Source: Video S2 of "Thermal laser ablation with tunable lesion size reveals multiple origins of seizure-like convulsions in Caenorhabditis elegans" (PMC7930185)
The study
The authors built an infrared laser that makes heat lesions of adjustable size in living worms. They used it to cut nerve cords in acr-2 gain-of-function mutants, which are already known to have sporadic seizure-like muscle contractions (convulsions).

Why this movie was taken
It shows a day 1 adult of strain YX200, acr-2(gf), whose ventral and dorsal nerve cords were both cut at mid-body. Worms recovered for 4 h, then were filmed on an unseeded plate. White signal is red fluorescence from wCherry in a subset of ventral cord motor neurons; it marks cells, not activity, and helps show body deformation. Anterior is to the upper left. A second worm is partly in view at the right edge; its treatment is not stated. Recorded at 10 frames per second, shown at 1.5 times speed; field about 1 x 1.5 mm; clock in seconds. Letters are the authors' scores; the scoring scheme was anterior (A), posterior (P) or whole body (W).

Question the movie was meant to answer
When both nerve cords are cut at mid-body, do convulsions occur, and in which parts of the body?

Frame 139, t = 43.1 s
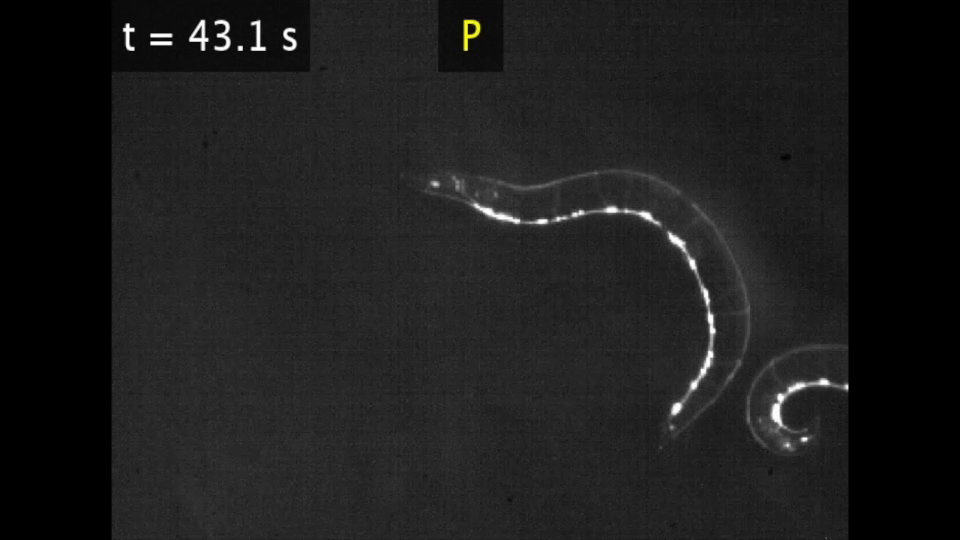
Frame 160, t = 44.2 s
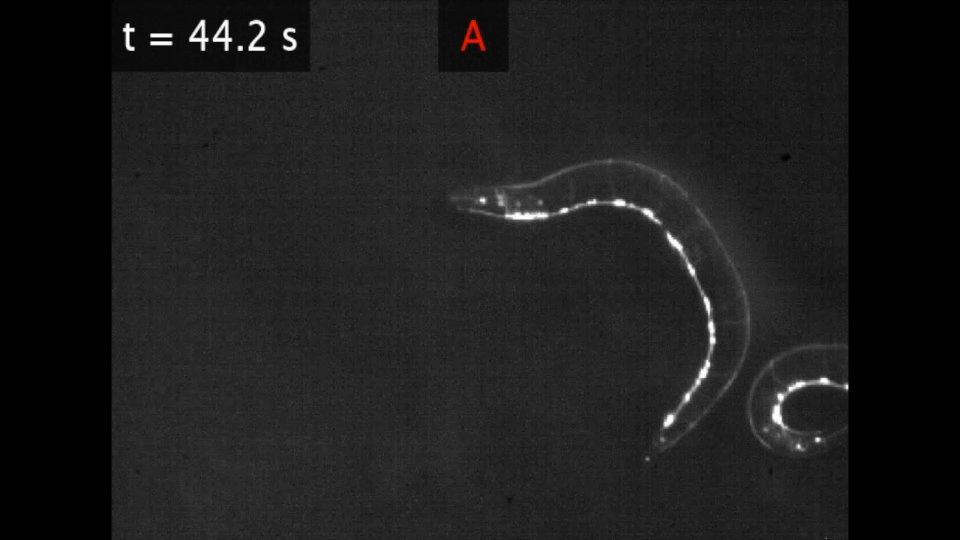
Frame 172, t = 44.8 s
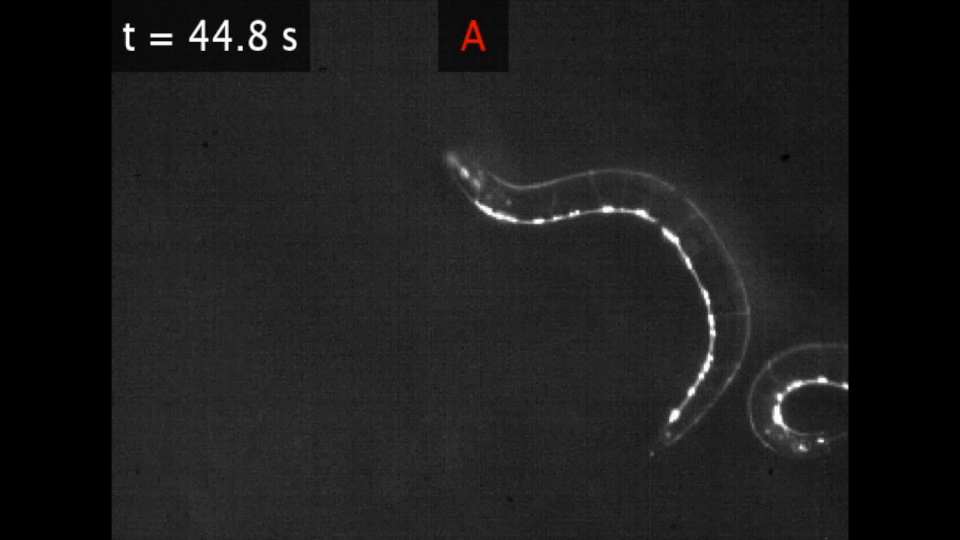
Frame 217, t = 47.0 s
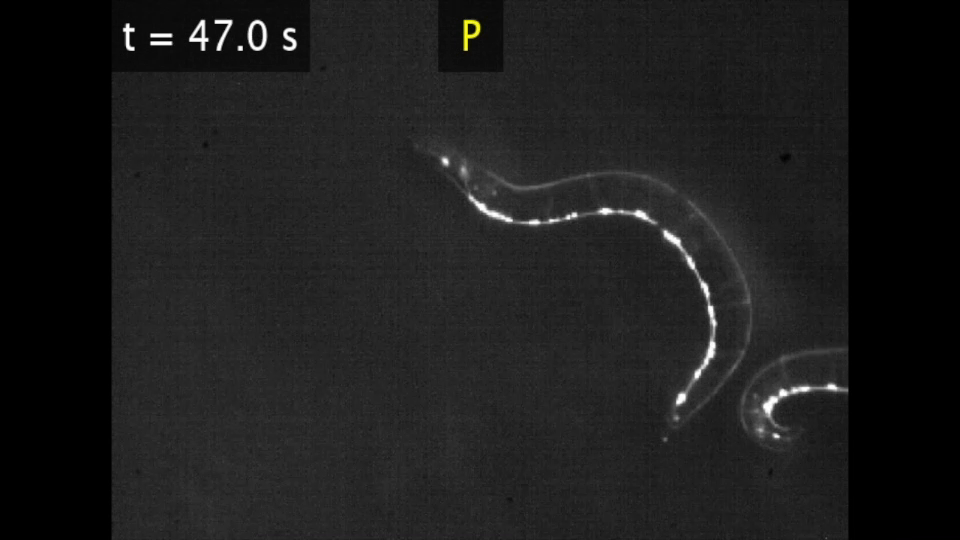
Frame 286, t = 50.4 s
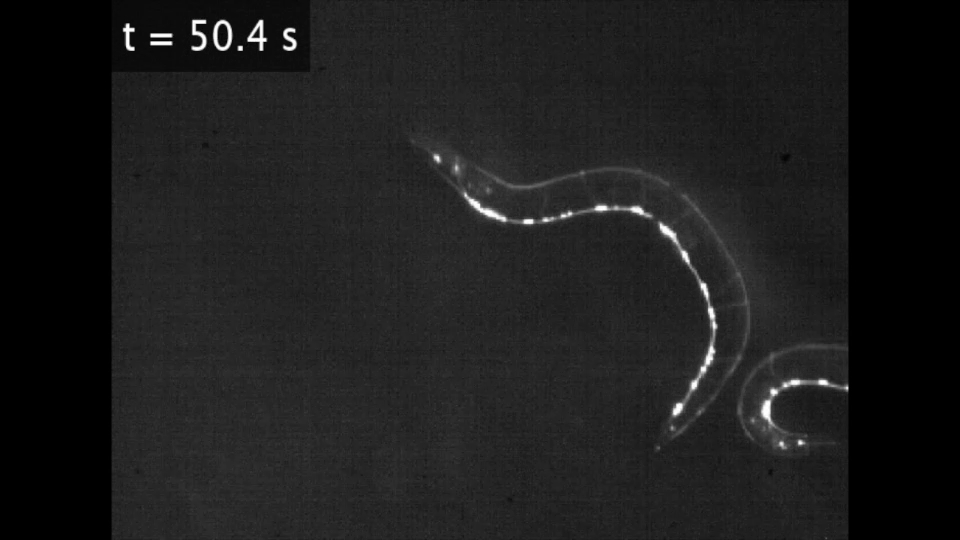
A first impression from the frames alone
Stronger posterior convulsions are followed by longer silent intervals. When the burst sizes and onsets in the notes are lined up, each burst's size seems to predict the wait to the next one. Bursts of about 5-8% (42.9, 50.6, 53.6 s) were followed by 3.0-3.7 s. Bursts of about 9-11% (38.7, 46.6, 57.0, 61.5 s) were followed by 4.0-4.5 s. Bursts of about 12-13% (65.8, 77.2, 84.0 s) were followed by 6.8-11.4 s. Size fits the preceding interval less well. Inference: the isolated posterior circuit may behave like a relaxation oscillator, with each burst leaving a refractory state in proportion to its strength (transmitter depletion, receptor desensitisation or slow afterhyperpolarisation). Caveats: only ten intervals, approximate sizes, and the strongest bursts all come late, so slow fatigue is confounded with burst size.

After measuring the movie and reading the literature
Convulsion size does not clearly set the wait
In one nerve-cut worm, bigger rear-body convulsions came before longer waits, but with only ten intervals the pattern cannot be told apart from a mid-movie slowing that began at one unusual contraction, possibly a defecation cramp scored as a convulsion.

After both nerve cords of this acr-2(gf) worm were cut at mid-body, its rear half convulsed eleven times in sixty seconds. The first reader proposed that a stronger convulsion is followed by a longer silence, as if each burst left a refractory state in proportion to its strength. The evidence is one worm and ten intervals; no other cut worm is filmed, so repetition and cause cannot be tested.

I traced the ventral cord in every decoded frame and measured the length from tail to cord gap. Tracking is clean (noise 0.09 px on about 215 px), and the body widens as it shortens in all eleven bursts. The reader's times and sizes were nearly right. Depth correlates with the time to the next onset (rho 0.84, p=0.003), no single interval makes the trend, and it survives linear rank time (0.76, p=0.018).

The stronger claim does not hold up. Larger bursts relax more slowly (rho 0.73), and relaxation is part of an onset-to-onset interval. Counting silence only gives 0.62 (p=0.06) or 0.47 (p=0.18). Size relates to the preceding silence about as well (0.79), and the two directions are not separable. The intervals fall into two groups: seven of 3.1-4.4 s, then 11.4, 6.8 and 8.1 s. Among the first seven the relation is not significant (0.56, p=0.20), and a step at 65 s leaves no significant size term (p=0.19). That step was chosen after seeing the data, so a modest true effect remains possible.

The burst that starts the second group is the odd one of eleven. Its fall takes 0.8 s rather than 0.2-0.5 s and begins at the tail; the tail tip shortens by about 28%. From 69.3 s the head draws back over about 1.5 s, slower than at the other three anterior events measured. The posterior and anterior troughs are about 4.1 s apart, close to the 4.5 s between defecation contractions in PMC4657007. A control came out against this reading: in the uncut worm of S1, three of three measurable convulsions also shorten the tail tip, by 19-25%. The worm is off food and no expulsion is seen. I put defecation at 0.55, an atypical convulsion at 0.45.

The source paper reports times, regions and rates, not sizes, and I found no printed size-to-interval relation for acr-2 convulsions.

Verdict: a real raw correlation in one worm that cannot be separated from a change of state and from relaxation time. A refractory state in proportion to burst strength is not shown.

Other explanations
(a) Size-proportional refractory state (the reader's). For: rho 0.84, leave-one-out, partial on linear rank time. Against: not significant for silence, within the first seven, or with a step; no clear forward direction. 0.2. 
(b) Recovery-limited size: longer preceding rest allows a bigger burst. For: rho 0.79 with preceding silence; partial on time 0.82, p=0.012 without 65.8 s as target. Against: partial 0.56, p=0.12 with all bursts; same early/late confound. 0.3 as a contributor. 
(c) Slow fatigue. For: intervals rise with time, rho 0.74. Against: looks like a step, and late bursts are larger. 0.15. 
(d) Interference from anterior convulsions. For: A events near 44, 71 and 79 s coincide with fast re-lengthening of the posterior; the intervals from 65.8 and 77.2 s contain A labels. Against: the interval from 84.0 s is long without one, that from 42.9 s short with one. 0.25 as a contributor. 
(e) Tracking or focus artefact in the sizes. Against: continuous bands in the kymograph, and the body widens as the cord shortens in all 11 bursts. Below 0.03. 
(f) 65.8 s is an atypical convulsion, for example one recruiting the whole tail as in the uncut worm. 0.45, the complement of the defecation reading. 
Contributors overlap and do not sum to 1.

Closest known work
Nearest for the convulsions: PMC7930185 (opened), independent anterior and posterior convulsions after cord cuts, without sizes or intervals. Nearest for the odd event: PMC4657007 (opened), body-length detection of posterior and anterior defecation contractions 4.5 s apart, posterior bend on relaxation; same sequence as our 65.4-71.2 s, but in intact animals without acr-2(gf). 
PMC2787625 (opened, passages): acr-2(n2420gf), 9±1 convulsions per minute; rates. 
PMC3642046 (opened, passages): convulsion scored as visible shortening; frequencies. 
PMC9120479 (opened, passages): defecation sequence about every 45 s. 
PMC8560089 (opened, passages): relaxation oscillator in C. elegans, for undulation. 
PMC3080843 (opened, passages): model in which correlation alone cannot identify which slow feedback controls episodes. 
PMC1857824 (opened, passages): burst statistics in leech and hippocampal networks; no size-to-next-interval result in passages read. 
PMC5780042, PMC5780044 (abstracts only): local rhythm generators in the cord. 
Left as new: only a descriptive one-worm size series and the suggestion of a state change at 65 s. From memory, untested: work relating episode size to preceding or following rest.

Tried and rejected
My first reading treated tail-tip shortening as a mark of defecation; the S1 control came out against that (3 of 3 measurable convulsions shorten 19-25%), so the probability was lowered from 0.75 to 0.55. The S1 29.5 s event was unusable (tracker slip). Recovery at 80% of depth failed for the 61.4 s burst (negative silence), replaced by 50% and 70% bounded by the next onset. Burst area dropped for the same reason. The bead behind the gap jumped along an elongated blob, so the dark gap was tracked. The first anterior path tracker lost the head after about 72 s and was replaced by a re-seeded head bead. Strains of the 28-80 and 80-116 px segments switch between bands and were not interpreted. Peak shortening speed as size gave rho 0.40, p=0.26. No expulsion seen.

